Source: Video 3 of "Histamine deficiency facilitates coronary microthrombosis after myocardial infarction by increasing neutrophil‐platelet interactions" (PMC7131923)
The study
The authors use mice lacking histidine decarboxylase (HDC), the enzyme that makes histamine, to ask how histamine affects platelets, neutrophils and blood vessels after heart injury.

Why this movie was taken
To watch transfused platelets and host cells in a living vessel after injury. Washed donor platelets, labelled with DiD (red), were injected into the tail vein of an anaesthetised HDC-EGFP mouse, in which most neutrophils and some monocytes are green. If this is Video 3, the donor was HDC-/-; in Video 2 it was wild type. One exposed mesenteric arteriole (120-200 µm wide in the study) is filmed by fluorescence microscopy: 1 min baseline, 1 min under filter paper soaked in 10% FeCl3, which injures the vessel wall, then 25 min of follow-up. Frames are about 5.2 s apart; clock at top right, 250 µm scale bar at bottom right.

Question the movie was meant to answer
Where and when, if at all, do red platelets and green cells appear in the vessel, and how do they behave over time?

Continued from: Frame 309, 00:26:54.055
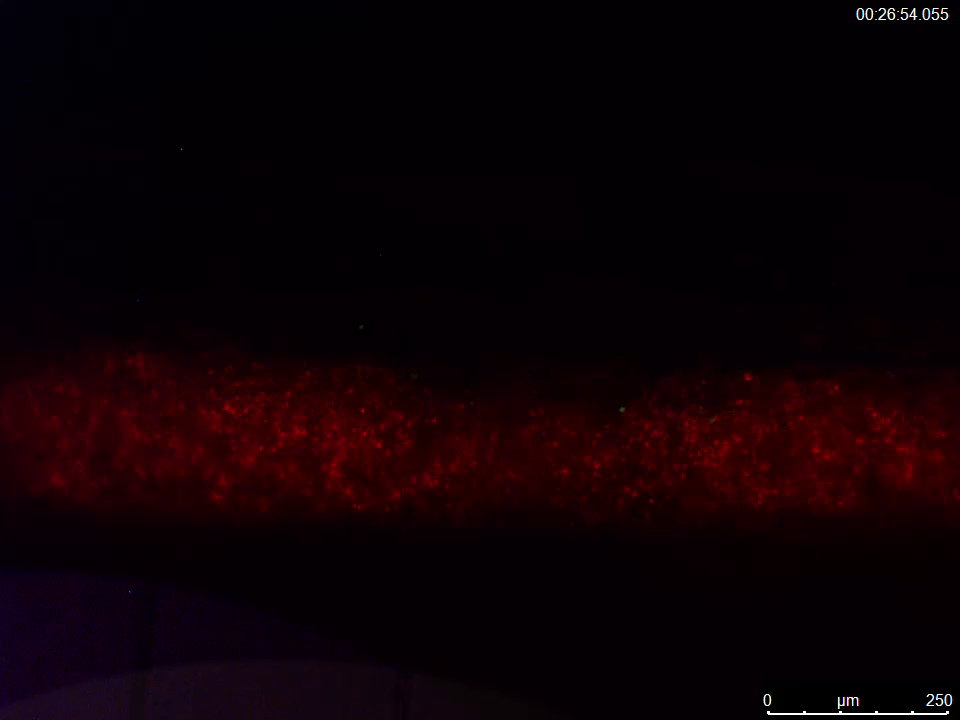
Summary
The quiet arteriole became a persistently adhesive wall that repeatedly gained, moved and shed platelets. No DiD-labelled platelets accumulated before signal was lost from about 1:08 to 2:01, presumably during FeCl3 exposure. When the view returned at 2:06, they had begun attaching. Deposits strengthened at two sites by 5:35 and appeared clearly at a third by 9:36. The second-site mass was drawn out and partly lost at 8:44-8:49. EGFP-positive cells, probably neutrophils, were first clear inside the channel at 11:11-11:16. Between 12:08 and 12:13 the regrown second-site mass vanished, probably as an embolus, yet platelets returned within a minute. From 19:12 to 19:34 another mass slid along the vessel; it later crept into the third-site deposits while platelets behind it retracted, then lurched forward again at 24:12-25:10. Most of the channel still held platelets at 26:54. Most EGFP-positive cells stayed for seconds to minutes.

αIIbβ3 probably linked the platelets, and P-selectin and β2 integrins may have held the leukocytes; none was tested. Lasting occlusion was not established.

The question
The movie answers partly. DiD-labelled platelets were seen from 2:06, accumulated along most of the segment and were partly lost at 12:13 (compare 5:35, 12:13, 18:04 and 26:54). EGFP-positive cells were clear inside the channel's outline from 11:11-11:16, among platelets or near a margin, mostly the one opposite the fat-like cells seen at 0:00. Some arrested (18:04); others moved at about 1-12 µm/s, rode the platelet mass or left.

Earlier leukocyte arrival could have been missed because of blood absorption, defocus and fading green signal; tissue fluorescence fades to almost nothing in all three of the paper's movies. Host platelets are unlabelled. If the donor was HDC-/-, platelet-made histamine is dispensable for adhesion, but one vessel cannot measure histamine's effect.

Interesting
1. One EGFP-positive cell, in place from 11:47, kept its position at 12:13 as the surrounding platelets vanished, and a spot there remained traceable, ever fainter, past 21:00. It may have been held by the wall, or by unlabelled clot, independently of the lost mass. Confidence is moderate, since identity rests on position. Label host platelets and Ly6G, then block β2 integrins or αIIbβ3.

2. After the 19:12 slide, platelets behind the gap moved up to about 75 µm against the embolus's direction by 23:13, then forward again by 25:10. Platelet contraction, elastic recoil or changing flow could drive this. Confidence is high for the movement, low for its cause. Track flow with beads and inhibit platelet myosin to separate these.

3. Platelets returned to the cleared stretch within a minute, as many small spots, so embolisation probably left an adhesive surface. Confidence is high for the return, moderate for the cause. Image exposed collagen, von Willebrand factor and fibrin, and inject a second-colour platelet batch after embolisation to distinguish fresh capture from redistribution.

